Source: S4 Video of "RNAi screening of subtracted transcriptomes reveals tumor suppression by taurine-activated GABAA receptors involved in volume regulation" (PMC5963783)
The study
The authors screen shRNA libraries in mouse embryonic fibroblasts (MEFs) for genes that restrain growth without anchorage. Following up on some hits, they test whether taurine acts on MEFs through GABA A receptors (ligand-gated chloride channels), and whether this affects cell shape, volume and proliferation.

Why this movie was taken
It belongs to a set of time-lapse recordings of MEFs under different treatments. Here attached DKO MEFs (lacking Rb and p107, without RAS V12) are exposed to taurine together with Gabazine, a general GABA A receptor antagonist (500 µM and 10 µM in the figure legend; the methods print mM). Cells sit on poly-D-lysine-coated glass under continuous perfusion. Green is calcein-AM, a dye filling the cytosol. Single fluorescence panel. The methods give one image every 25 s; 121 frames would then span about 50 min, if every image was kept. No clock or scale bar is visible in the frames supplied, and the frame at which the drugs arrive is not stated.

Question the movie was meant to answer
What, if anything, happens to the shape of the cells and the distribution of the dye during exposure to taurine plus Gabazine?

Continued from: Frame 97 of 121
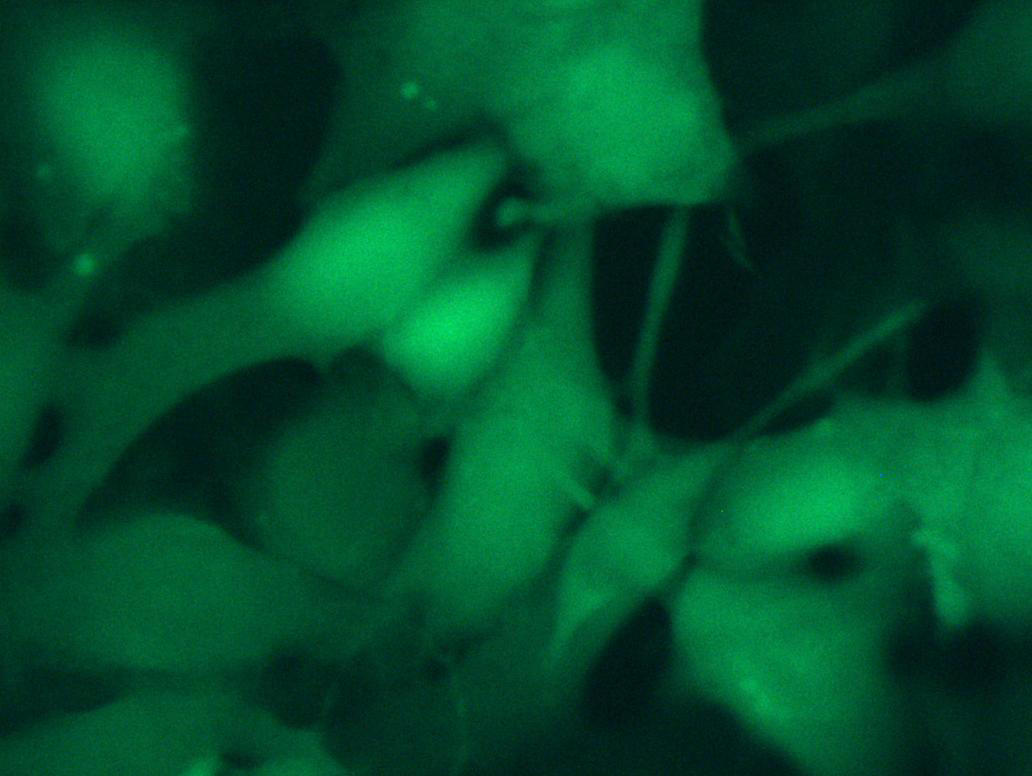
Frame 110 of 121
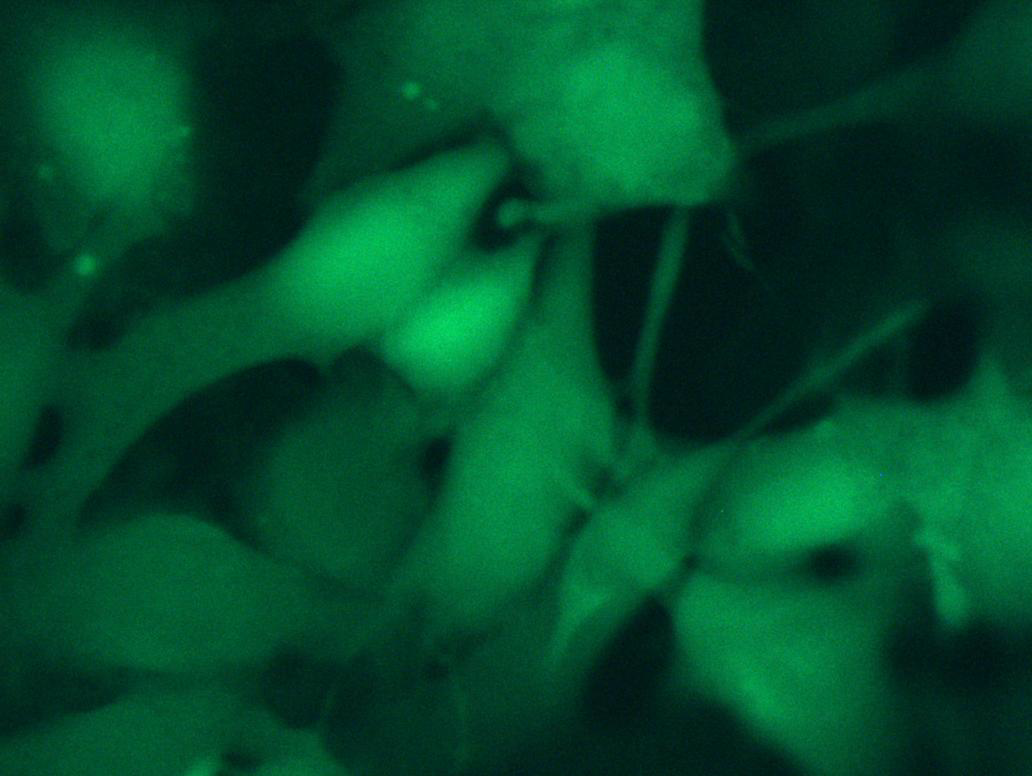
The fibroblasts keep their outlines, attachment and spread shape for about 5 more minutes (if every image was kept). The cleft between the tapered and spindle-shaped cells stays open, and the knob-ended process and bridging strands hold their form. Any osmotic effect of chloride or taurine movement therefore remains too small, or too well compensated, to move a cell border.

Calcein stays cytosolic, with the cells dimming together by only about 1 to 3%, the tapered cell slightly more than the spindle-shaped one. Bleaching with slow dye loss could explain this. The fine strands among the lower flat cells fade again, which supports focus drift and not retraction of those strands.

This stretch is the most telling part of the movie if treatment was timed as in its companions. In taurine alone, and likewise in the GABA A agonist muscimol, cells of this genotype put out large round blebs over these frames, and in taurine their bodies have lost most of their dye by frame 110. None of that happens here. The contrast supports a block by Gabazine and makes an inherent lack of taurine response less likely, but it rests on separate fields with unstated addition times.

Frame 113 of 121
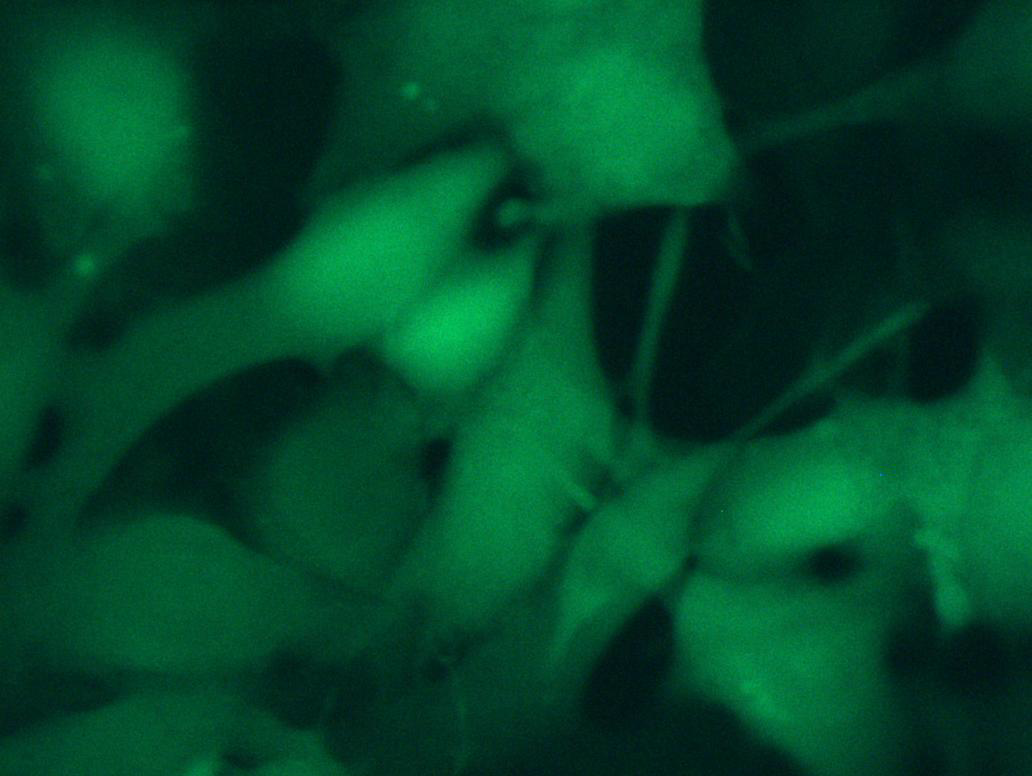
The fibroblasts keep their outlines and attachment over this short interval (about 75 s if every image was kept). The tapered and spindle-shaped cells stay separated by the same narrow cleft, and the knob-ended process and bridging strands neither swell, bead nor shorten, so no chloride- or taurine-linked water shift is large enough to move a border.

Every cell dims together, by roughly 7 to 11%, in two abrupt drops, one between frames 110 and 111 and a larger one between 112 and 113. Touching and separate cells, bright and dim, fall by similar fractions, so this is not leak from the tapered or broad upper cell; a change in illumination or focus explains it far better. Fine strands among the lower cells look briefly clearer at the second drop, which suggests that focus shifted a little then.

The shared dimming is also unlike the dye loss in the paper's taurine-alone recording, where blebs swell as the cell bodies empty over many frames. The lack of any bleb here remains compatible with Gabazine block.

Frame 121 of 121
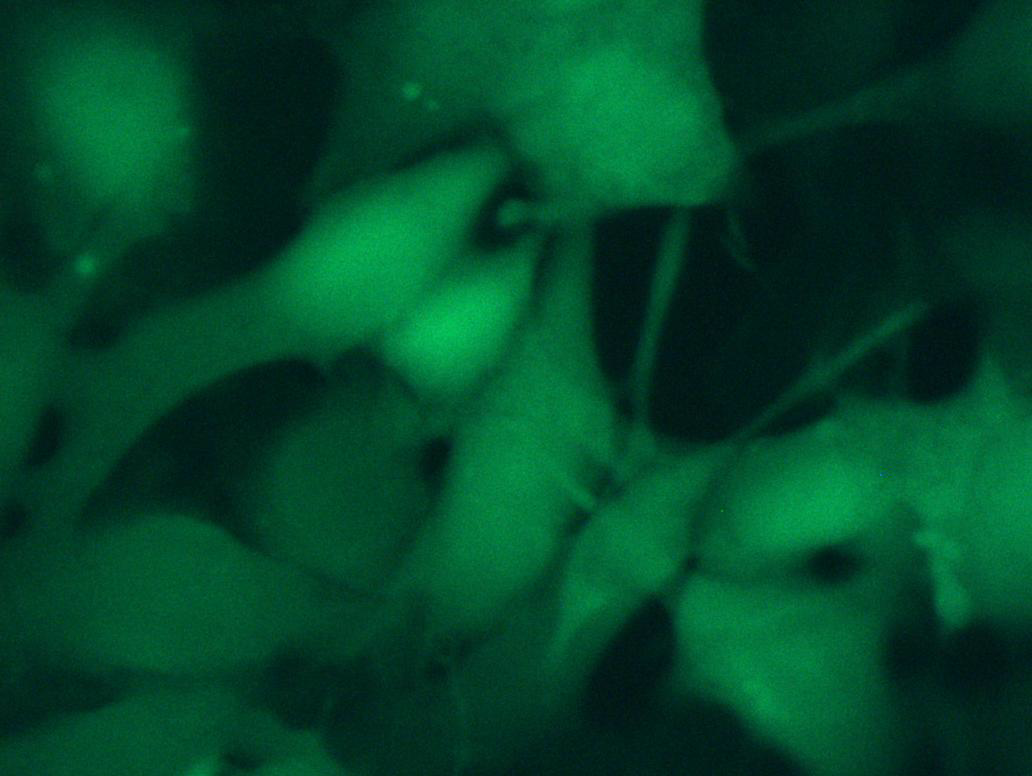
The fibroblasts end the movie spread, attached and still holding calcein. Over these last 3 min or so (if every image was kept), the narrow cleft between the tapered and spindle-shaped cells, the short spike between the lower cells and the long bridging strands all keep their form, and most cells change in brightness by no more than 1 to 3%.

Across the recording, no cell rounds, blebs or visibly changes area, so membranes stayed intact and any water shift was small, compensated or confined to cell height. Dye distribution did change locally: the punctate cell lost about half of its diffuse signal, mostly early, and the large tapered cell about a third, more than most of their neighbours, while many puncta disappeared, several of them in single steps during the first quarter.

This is the outcome expected if Gabazine blocks taurine at GABA A receptors. The paper's matching cells in taurine alone do change, forming large blebs after about frame 95 and ending with only about a tenth of their starting dye in the measured bodies. That makes a block the leading explanation, although the two recordings show different fields and neither states when the drugs arrived.

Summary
Calcein-loaded fibroblasts keep their dye while membranes stay intact, and keep their shape while adhesion, cortical tension and ion, osmolyte and water fluxes stay balanced. If taurine opened GABA A receptors, chloride flux could disturb that balance; Gabazine should prevent this. Times assume every image was kept. At the start the cells are spread, closely packed and joined by thin processes. The punctate cell loses about 23% of its diffuse dye by frame 9 (about 3 min), about 30% by frame 20 (about 8 min) and about half by the end. The large tapered cell in the middle loses about a third, slowly, while the spindle-shaped cell beside it ends near its starting level. Single puncta vanish in one step each, for example between frames 6 and 7, 14 and 15, and 19 and 20. Puncta around the dim, flat cell mostly fade by frame 36 (about 15 min), and the punctate cell's vesicle cluster softens by frame 66 (about 27 min). Cell borders, clefts and bridging processes hold to frame 121 (about 50 min), apart from slight drift of the whole field. All cells dim together in abrupt steps at frames 20 to 21, 96 to 97 and 110 to 113, probably through illumination or focus, on top of mild bleaching. No cell visibly rounds, blebs or detaches.

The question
The fibroblasts show no clear shape response: frames 1, 21, 66, 97 and 121 show the same spread bodies, clefts and bridges. Most calcein stays cytosolic; the exceptions are the losses in two cells and the fading of puncta, which begin early. The movie therefore answers the descriptive question clearly for cell outlines, but only partly for dye and volume, because height is not measured and focus drifts. The companion recordings give this stability its meaning. In taurine alone, cells of the same genotype are quiet until about frame 95, then form large dye-filled blebs, and the measured cell bodies keep only about a tenth of their dye by frame 118. Muscimol, a GABA A agonist, causes similar blebs from about frame 93. Taurine with a second GABA A ligand (labelled L655703) causes none. In neurons elsewhere, taurine opens GABA A receptors and Gabazine (SR95531) blocks the current (PMC3975117). Together these favour a Gabazine block over an absent taurine response. If the recordings were timed alike, only about the last 25 frames test it. Different fields, unstated addition times and the lack of chloride measurements leave late or failed drug delivery possible.

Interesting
1. Two neighbouring fates stand out: the punctate and large tapered cells lose dye while the spindle-shaped cell brightens by about 15% by frame 20 relative to the losing cells' fall. The losing cells could be leaking dye, exporting it through anion transporters or sharing it through gap junctions, which pass calcein between mouse embryonic fibroblasts (PMC5358335). Cells that do not touch the punctate cell brighten too, which argues against simple transfer; focus may contribute. Confidence that the punctate loss is real is moderate to high, and in its cause low. Z-stacks, probenecid, a gap-junction blocker and photobleaching recovery would separate these.

2. Puncta disappear one by one, each within about 25 s and at different times, mostly before frame 28, while other puncta and cell outlines stay put. A shared focus change would not do this, so single dye-filled vesicles probably ruptured or fused, perhaps stressed by the excitation light; washed-off fragments are possible. The slower fading of the remaining puncta may be focus. Confidence in single-vesicle loss is moderate. Lower light doses and a lysosomal marker would test it.

3. A finger-like structure beside the cells at the right gains contrast from the first frames, is distinct by about frame 36 and persists, its tip almost fixed after frame 20 while other cell edges stay still. It could be a fold filling with dye or a structure coming into focus. Confidence is low. Membrane and actin labels in three dimensions would test it.

